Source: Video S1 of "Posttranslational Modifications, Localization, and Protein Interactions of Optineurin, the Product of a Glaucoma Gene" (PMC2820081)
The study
The authors characterise optineurin, a protein linked to normal tension glaucoma, in cultured RGC5 cells (a retina-derived line used as a retinal ganglion cell model; described as rat, but a later re-characterisation reported mouse origin) and human retinal pigment epithelial cells. They examine its modifications, location, partners and turnover, and what happens when it is overexpressed.

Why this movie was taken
It is part of the description of overexpressed wild-type optineurin. One live RGC5 cell, transfected to express optineurin fused to green fluorescent protein, is imaged by fluorescence microscopy. Green shows the fusion protein; the authors call the bright granular or punctate structures "foci". There is one panel, one colour, no other marker and no drug treatment. The caption says one image every 7 s for 7 min, but the file has 30 frames, which at 7 s would span about 3.5 min, so the true interval or duration is uncertain. No clock or scale bar is visible in the frames checked; scale not given.

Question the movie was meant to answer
How, if at all, do the optineurin-GFP foci change over minutes in a living cell?

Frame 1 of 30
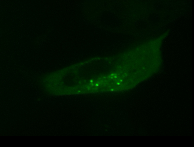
This RGC5 cell is making more optineurin than usual, and the GFP tag shows how that protein is split between a soluble pool and compact foci. From other work, optineurin is a cytosolic adaptor that oligomerises through coiled coils, binds ubiquitin, and links Rab8, myosin VI and huntingtin to Golgi organisation and vesicle traffic; it also acts as an autophagy receptor. Foci could therefore be optineurin recruited onto vesicles, carriers or autophagosomes, or protein assemblies driven by overexpression, and GFP alone cannot separate these. Elsewhere, overexpressed optineurin partly overlaps transferrin receptor and Rab11, markers of recycling endosomes (PMC2826298), which favours membranes for some foci. Their behaviour over minutes can help: cargo on motors should make directed runs, tethered or large assemblies should mostly jiggle, and meeting foci might fuse or separate.

At the start, the cell holds both pools. Diffuse fusion protein fills the cytoplasm out to the tapered process but is largely excluded from the large oval nucleus, which only a thin cytoplasmic rim separates from the nearest cell edge. A smaller round region beside it is just as dark and is probably a vacuole, since the faint neighbouring cell contains several similar spaces, though a nuclear lobe is possible. About eight to ten bright foci, with many fainter ones, gather mostly along one side of the nucleus, where Golgi and recycling membranes often lie, though no marker confirms that here. A few sit near the cell edge. One frame cannot show whether any are moving.

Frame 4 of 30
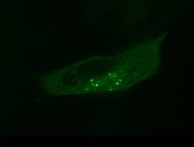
The foci are behaving as two populations. The large bright ones beside the nucleus keep their identity and rough spacing, moving only about their own width, so they are probably tethered, crowded by surrounding organelles, or simply too bulky to diffuse far. None makes a sustained directed run, though a short motor-driven step between images would be missed.

The small foci turn over more. The isolated spot in the cytoplasm away from the nucleus is lost by the next image, and the one near the lower edge gives way to fainter, shifting spots and then a diffuse patch. A dim focus between the two bright ones next to the nucleus becomes distinct. These may be small carriers moving, or material assembling and dispersing; passage through the focal plane would look the same. In the nearby cluster, neighbours shift and crowd together, but no fusion is resolved.

The cell margin beyond the clustered foci also draws in slightly, probably by ordinary actomyosin-driven retraction, while the soluble pool looks unchanged.

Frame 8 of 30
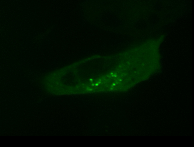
The foci keep their two behaviours, but a patch near the lower cell edge now looks reversible. The diffuse optineurin there sharpens into one compact focus by the next image, stays fairly compact for about three images, then spreads into an irregular patch again. This weakens my earlier suggestion that its material was dispersing for good: small vesicles may be gathering and separating, or one structure may be turning or shifting in depth.

Among the large foci, the trio beside the nucleus barely changes. Another bright focus steps about one focus-width away from its neighbour, mostly at once, then drifts slightly toward the spot at the cell edge. They end close but separate, so this is not fusion; a brief motor pull or cytoplasmic flow could explain the step. Small foci beside the trio brighten into a short string, perhaps carriers collecting there.

The cell edge now behaves differently in different places. The lower margin stops retracting and pushes back out by about half a focus-width on either side of a stretch that stays drawn in, leaving a concave edge with a sharp far corner, as expected if the cortex is held between adhesions. The process meanwhile shortens by about two focus-widths, so contraction is strongest at that end.

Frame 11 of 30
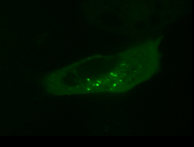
The optineurin foci now rearrange mainly by short moves, including some that persist in one direction. One member of the trio beside the nucleus, which I had called barely changing, slips over three images about one focus-width away from its partners, so at least some large foci are not firmly fixed. In the outer cytoplasm, a small focus travels one to two focus-widths inward toward the nucleus, mostly in the first image. Slow motor pulling or local cytoplasmic flow could do both.

Farther along the nucleus, one of two faint foci appears to approach the other over two images and stays beside it as a close pair. This fits small carriers meeting, though identity between images is uncertain and fusion is not resolved.

The patch near the lower cell edge is compact again by the next image and remains so, strengthening the case for reversible gathering or reorientation. The bright focus near the concave margin also looks rounder while its edge neighbour fades, but nothing visibly passes between them. A small focus sharpens in the thin cytoplasmic rim beside the nucleus. The lower margin keeps filling back out while its far corner pulls in and loses its angle, and the process goes on shortening.

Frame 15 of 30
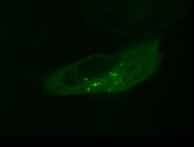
Optineurin-rich structures are now reorganising even among the large foci. The bright focus near the concave margin falls to about a third of its peak brightness within two images, broadening into an irregular patch and then a small, dim focus as it slides about one focus-width back toward its neighbour. Bleaching cannot explain this because the brightest focus keeps its signal, but the structure could have split, shed optineurin or shifted in depth. One focus beside the nucleus also dims by about half and then partly recovers, which favours depth change for that one at least. The spot at the adjacent edge, which had faded, becomes distinct again, though no transfer between the two is visible.

The close pair farther along the nucleus spreads, separates into two faint spots, then becomes one compact focus that persists for two images. Fusion is possible, but so are overlap or one carrier leaving. Two bright foci beside the nucleus drift together toward the smaller dark region while their lower neighbour stays put, suggesting local cytoplasmic flow or a shared cytoskeletal pull.

The process keeps shortening and the cell's rounded end draws in, while the concave margin straightens by pulling in slightly. The edge beside the nucleus instead moves outward, so the cell is becoming shorter and fuller there, probably through actomyosin contraction.

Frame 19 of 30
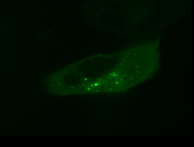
The optineurin foci beside the nucleus keep exchanging close neighbours while the main bright ones persist. As a small focus sharpens on one side of the brightest focus, its partner on the other side fades within one image, then sits against it again by the end. A third spot appears beside the bright pair farther along the nucleus, stays distinct for two images, then blends into an irregular cluster. Small carriers docking and leaving would fit, as would overlap in depth, so fusion remains unproven.

The focus near the concave margin that had dimmed becomes compact again and holds about half its earlier peak. Return in nearly the same place makes lasting dispersal less likely, and a depth change or renewed optineurin recruitment would fit. The single focus beyond the cluster, formed earlier where two faint spots met, fades by about half and a second faint spot shows beyond it by the end, so a lasting merger is not supported. The small focus at the edge sharpens for about two images and dims again, whereas the separate lower-edge patch that used to spread and gather has stayed compact.

More fine spots dot the outer cytoplasm, and a thin cytoplasmic strand now separates the nucleus from the round dark region; a slight focus shift could reveal both. The margin below the process straightens, and its lower corner sharpens again.

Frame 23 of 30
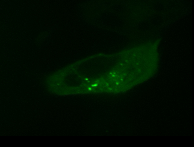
The brightest optineurin focus and its neighbour beside the nucleus now join, giving the strongest candidate for fusion so far. The gap between them closes over about two or three images, and the pair then stays as one short bar, with no gap resolved by the end. The bar has not rounded up, so this could be tightly docked vesicles, or viscous or solid-like assemblies sticking together. Complete mixing of their contents is not shown, and overlap in depth remains possible.

Farther along the nucleus, the irregular cluster resolves into three spots, so its earlier blending was crowding rather than lasting fusion. Contact between foci evidently does not always end in merger. The small focus at the edge near the concave margin sharpens again for one image, then smears into a patch.

Several small foci in the outer cytoplasm become distinct, and another appears beside the bright focus at the nuclear edge. The strand beside the nucleus sharpens too, so a slight focus shift may reveal them rather than new assembly. The notch below the process smooths out, and the rounded end of the cell draws in a little further.

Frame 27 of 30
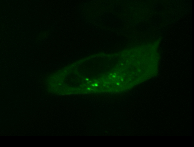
The two optineurin foci that joined beside the nucleus begin to come apart again, so the strongest candidate for fusion now looks like reversible contact. They hold as a bar for about two images with their centres still about one focus-width apart, then one end brightens and the bar tilts, and by the end a shallow gap separates a bright focus from a dimmer neighbour. This corrects my suggestion that they might be fusing: full mixing would be unlikely to reverse so cleanly, and docked vesicles, sticky assemblies or overlap in depth fit better. The trio farther along the nucleus also keeps its members distinct despite close contact.

The patch near the once-concave margin stretches into a short streak in the next image, then breaks into faint spots. Small carriers separating along a track could do this. Several small foci in the outer cytoplasm fade while the strand beside the nucleus blurs, supporting a slight focus shift rather than disassembly. The lower margin straightens as the far edge regains a sharp corner, consistent with cortex tension between adhesions.

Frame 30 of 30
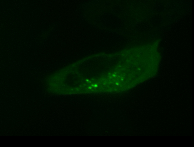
Optineurin foci beside the nucleus are crowding together again without a lasting merger. The gap in the separating pair deepens in the next image, then almost closes, and the pair ends as a bright focus touching a dimmer neighbour. This repeat favours reversible docking or overlap in depth over fusion. The lower focus closes part of its distance to them, mostly in the first step, and stays distinct, as slow cytoskeletal pulling or crowding would allow.

Small foci remain changeable: one near the cell's rounded end is lost, others appear along the lower margin, and one in the outer cytoplasm sharpens as another, nearer the nucleus, dims. A slight focus shift could contribute. The process shortens only a little while the margin below it fills out, and the rounded end has stopped drawing in.

Overall, this cell's foci are dynamic but mostly local, with persistent large structures, changeable small ones and no clear long-range runs. Without membrane or autophagy markers, vesicles and protein assemblies both remain possible.

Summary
This RGC5 cell holds optineurin-GFP as a soluble cytoplasmic pool and as foci clustered beside the nucleus. From other work, optineurin links ubiquitin, Rab8 and myosin VI to vesicle traffic, so the foci could be membrane carriers or overexpression-driven assemblies. Times assume 7 s per image; they would roughly double if the file spans 7 min.

At 0 s (frame 1), several bright foci sit beside the nucleus among fainter ones. A lower-edge structure is compact at 28 to 42 s, spreads at 49 s (frame 8), and is compact from 56 s (frame 9) onward. A focus near the concave margin falls to about a third of its peak by 84 s (frame 13), then holds about half of it or more from 105 s (frame 16) in nearly the same place, so lasting splitting or shedding is less likely than a depth change or exchange with the soluble pool. Two foci form a bar at 147 to 175 s (frames 22 to 26), separate most clearly at 189 s (frame 28), and touch again by 203 s (frame 30). Meanwhile the cell shortens by about a tenth along its length: the process retracts, mainly before 98 s, the rounded end draws in until about 170 s, and the edge beside the nucleus moves outward. The lower margin indents, refills and draws in locally.

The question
The foci do change over minutes. They shift over short distances, brighten and dim, and repeatedly touch and separate, while a perinuclear cluster persists throughout. The movie answers the question partly. Frames 1, 8 and 15 show rearrangement, and frames 5 to 9 show the lower-edge structure spreading and gathering. Frame 23 shows the bar, which separated by frame 28 and was again a touching pair in frame 30, so lasting fusion is not supported. A small outer focus moved inward by about three to four focus-widths over frames 7 to 12, but no long run is clear. In the paper's second movie, from an RPE cell, one focus stays nearly still for 13 images, then leaves as a long streak within about two, so rare fast runs could be missed here. One optical plane cannot separate real appearance or loss from depth changes, the timing is uncertain, and one unmarked cell cannot reveal what the foci are.

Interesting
First, touching foci did not round up into one (frames 22 to 30), and their centres stayed at least about one focus-width apart. They may be docked vesicles rather than freely coalescing droplets. Confidence is moderate, because overlap in depth could mimic contact. In HeLa cells, optineurin vesicles occasionally fused, and wild-type GFP-optineurin recovered from bleaching with a half-time near 1.7 s (PMC2826298), which argues against inert solid clumps there. Fast volume imaging with bleaching and a membrane marker in RGC5 cells would test it here.

Second, larger foci stay beside the nucleus while smaller ones come and go across the cytoplasm. The larger ones may be held near recycling membranes: overexpressed optineurin partly overlaps transferrin receptor and Rab11 (PMC2826298) but largely not EEA1 or Rab5 (PMC2902519). I am fairly sure of the clustering and unsure of its cause. Live Rab11, Golgi and LC3 markers, nocodazole and myosin VI depletion would help.

Third, a neighbouring cell about three to five times dimmer shows no foci, although foci scaled down with its signal should have been detectable. If it is a weakly expressing neighbour, focus formation may depend on optineurin dose. Confidence is low, since its signal could be autofluorescence or its foci out of the focal plane. Inducible expression, with foci counted against total GFP in many cells alongside endogenous optineurin staining, would test it.

